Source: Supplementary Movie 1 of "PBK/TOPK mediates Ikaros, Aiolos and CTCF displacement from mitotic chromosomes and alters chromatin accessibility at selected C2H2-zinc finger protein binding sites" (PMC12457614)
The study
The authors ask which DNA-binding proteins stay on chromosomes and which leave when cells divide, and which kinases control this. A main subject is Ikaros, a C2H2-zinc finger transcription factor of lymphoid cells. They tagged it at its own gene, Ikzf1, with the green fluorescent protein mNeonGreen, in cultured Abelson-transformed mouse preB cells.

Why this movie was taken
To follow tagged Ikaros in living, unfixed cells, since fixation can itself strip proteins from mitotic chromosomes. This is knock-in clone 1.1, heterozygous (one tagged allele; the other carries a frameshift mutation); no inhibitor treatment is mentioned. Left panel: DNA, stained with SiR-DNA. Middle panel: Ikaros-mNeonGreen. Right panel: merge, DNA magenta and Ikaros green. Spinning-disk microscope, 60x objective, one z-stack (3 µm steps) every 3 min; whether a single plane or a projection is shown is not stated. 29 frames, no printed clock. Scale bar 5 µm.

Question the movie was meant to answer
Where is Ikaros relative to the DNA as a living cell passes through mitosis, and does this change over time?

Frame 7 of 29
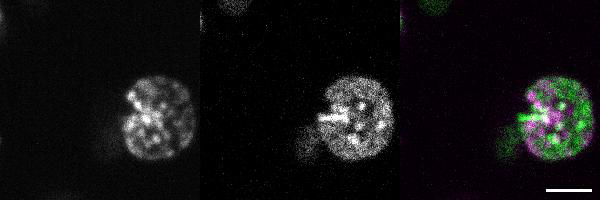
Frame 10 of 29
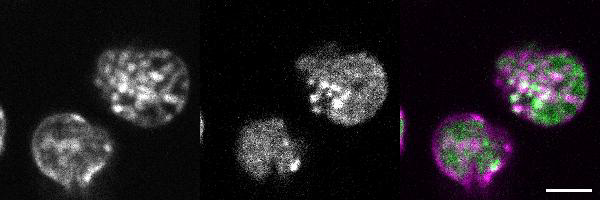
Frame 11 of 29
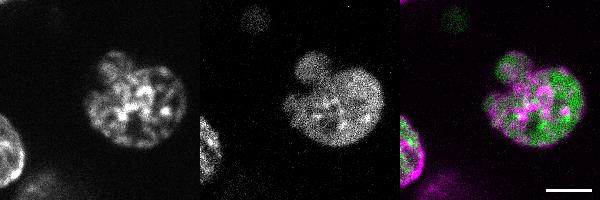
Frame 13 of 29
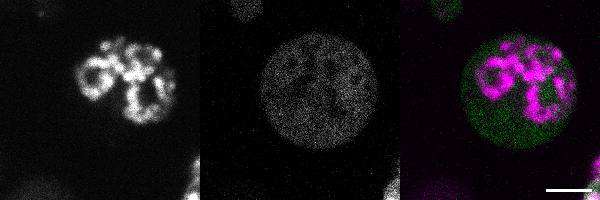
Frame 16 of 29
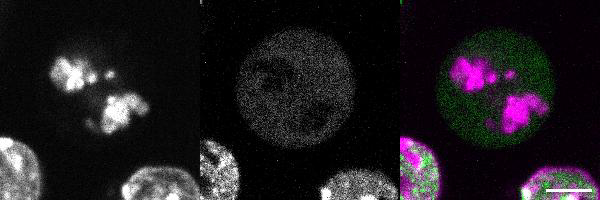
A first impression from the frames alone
Ikaros leaves its foci while the nucleus still confines it. Frames: in frame 10 compact Ikaros foci still sit on dense DNA. In frame 11 only a few weak spots remain. In frame 12 the DNA clumps appear as Ikaros-poor holes, yet Ikaros still ends sharply at the nuclear edge. It fills the whole cell only in frame 13. Known from other work: zinc-finger linkers become phosphorylated in the nucleus in mid to late prophase. Inference: a nuclear activity weakens DNA binding before the envelope opens, so mixing with cytoplasm is not the trigger. First condensation does not displace Ikaros, since the foci outlast it.

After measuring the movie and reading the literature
Ikaros spots fade before the protein leaves nucleus
In three of four filmed mouse immune-precursor cells, the DNA-binding protein Ikaros lost most of its spots on condensing chromosomes at least one frame (3 min apart) before it spread out of the nucleus; what releases it was not tested.

When a cell enters mitosis, Ikaros leaves DNA. Does it let go before the nucleus opens?

Two limits come first. The movies carry no envelope, import or kinase reporter, and they show one image per 3 min from stacks with 3 µm steps. So neither the cause nor full-volume loss can be tested.

In movie 1 the described order is there. Ikaros follows dense DNA in frame 10 (correlation 0.43), not in frame 11 (-0.04), and avoids it in frame 12 (-0.36). On a stricter measure, avoidance at frame 12 is borderline. Foci shrink from 0.045 to 0.012 of nuclear area, the lowest of 12 frames, though three remain. The signal outside the nucleus does not rise until frame 13.

Focus loss before spread is seen in 3 of 4 cells: movies 1, 2 and 4. Movie 3 does not show it: 6 of 15 earlier frames have as few foci. Movie 4 also has an earlier frame with equally few foci, after which they return, so plane choice can mimic loss. A control weakened my first reading: 10 of 48 neighbour nucleus-frames also show Ikaros negatively related to DNA. DNA 'holes' in one plane are therefore not a signature of release; the fall in foci within a cell is better evidence. Outward leak in the last confined frame is about zero in movies 1-3 and about 3% of the mixed level in movie 4.

The likely cause is PBK acting on zinc-finger linkers. The source paper shows that without PBK activity Ikaros stays on condensed metaphase chromosomes, which argues against compaction alone. In fixed HeLa, active PBK and then linker phosphorylation appear in the nucleus in mid to late prophase. That it acts in these cells at these frames is inference.

The reader's claim that mixing is not the trigger goes too far. Ikaros has not largely flowed out, but cytoplasmic proteins may flow in: in DT40 the barrier weakens while the lamina looks intact.

The paper already says that Ikaros dissociates during prophase, and its rebuttal places active PBK 'just ahead of Ikaros eviction'. Its prophase panels show foci still on condensed DNA. What I did not find stated is the order against loss of confinement. The nearest paper, PMC4359306, predicts it. I judge the finding real in movie 1, repeated in 3 of 4 cells, and a modest new case of a known kind.

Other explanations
1. Plane sampling (about 20%). For: 3 µm steps, display unstated; movie 4 frame 6 mimics the loss; 10 of 48 neighbour nucleus-frames are negative. Against: the last confined frame is the lowest of 12 in movie 1; in movie 2 its two confined late frames are the two lowest of 9; DNA is sharp in those planes; defocus in movie 1 frame 6 did not remove foci.
2. Partial barrier loss first, letting cytoplasmic factors in (about 20%; can coexist with the kinase account). For: barrier weakens before lamina loss in DT40; movie 4 shell up about 3%. Against: no clear outward rise in movies 1-3, but inflow is untested.
3. Exclusion by compaction alone (about 10%). For: DNA appears as holes. Against: foci sit on condensed DNA in frame 10 and in published prophase panels, and Ikaros stays on condensed chromosomes without PBK activity.
4. Bleaching or saturation (under 3%). Against: nuclear mean 78-85 in frames 10-12; 1-2% of nuclear pixels saturated.

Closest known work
Nearest: PMC4359306 (opened): fixed HeLa with lamin co-stain; linker phosphorylation is exclusively nuclear at mid-late prophase, just after nuclear PBK activation, and is associated with dissociation of zinc-finger proteins. Same: the predicted place and time. Differs: stains phosphorylation, not live Ikaros release. Left as new: the live order of focus loss and spread for endogenous Ikaros in 3 of 4 cells.
PMC12457614 (source, opened): same movies; prophase dissociation and PBK need stated; no order against loss of confinement found.
PMC8823707 (opened): DT40; barrier weakens before lamina loss, most chromatin proteins stay until envelope breakdown, c-Myc leaves early. No Ikaros passage was returned.
PMC5577188 (opened): cites linker phosphorylation from mid-prophase to telophase; about YY1.
PMC5337899 (abstract only): linker phosphorylation impairs CTCF DNA binding in mitosis.

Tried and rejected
My first version counted negative interior correlation in the last confined frame as the repeat. The neighbour control showed this is not specific (10 of 48 negative), so focus area within each cell is now the main measure. It also bounded leakage at about 1% from movie 3; movie 4 gives about 3%, so that bound is withdrawn. Comparison of the last frame with earlier tracked frames (3 of 4 against 2 of 40) gives p = 0.003 but treats repeated frames of a cell as independent; against neighbours p = 0.04; neither is relied on. Adaptive local-ratio correlation gave weaker values. Earlier focus counts were redone with background subtraction. Movie 3 tracking in frames 4-6 merged neighbours. Movie 4's neighbour is a late-telophase cell, so it is a poor interphase control.

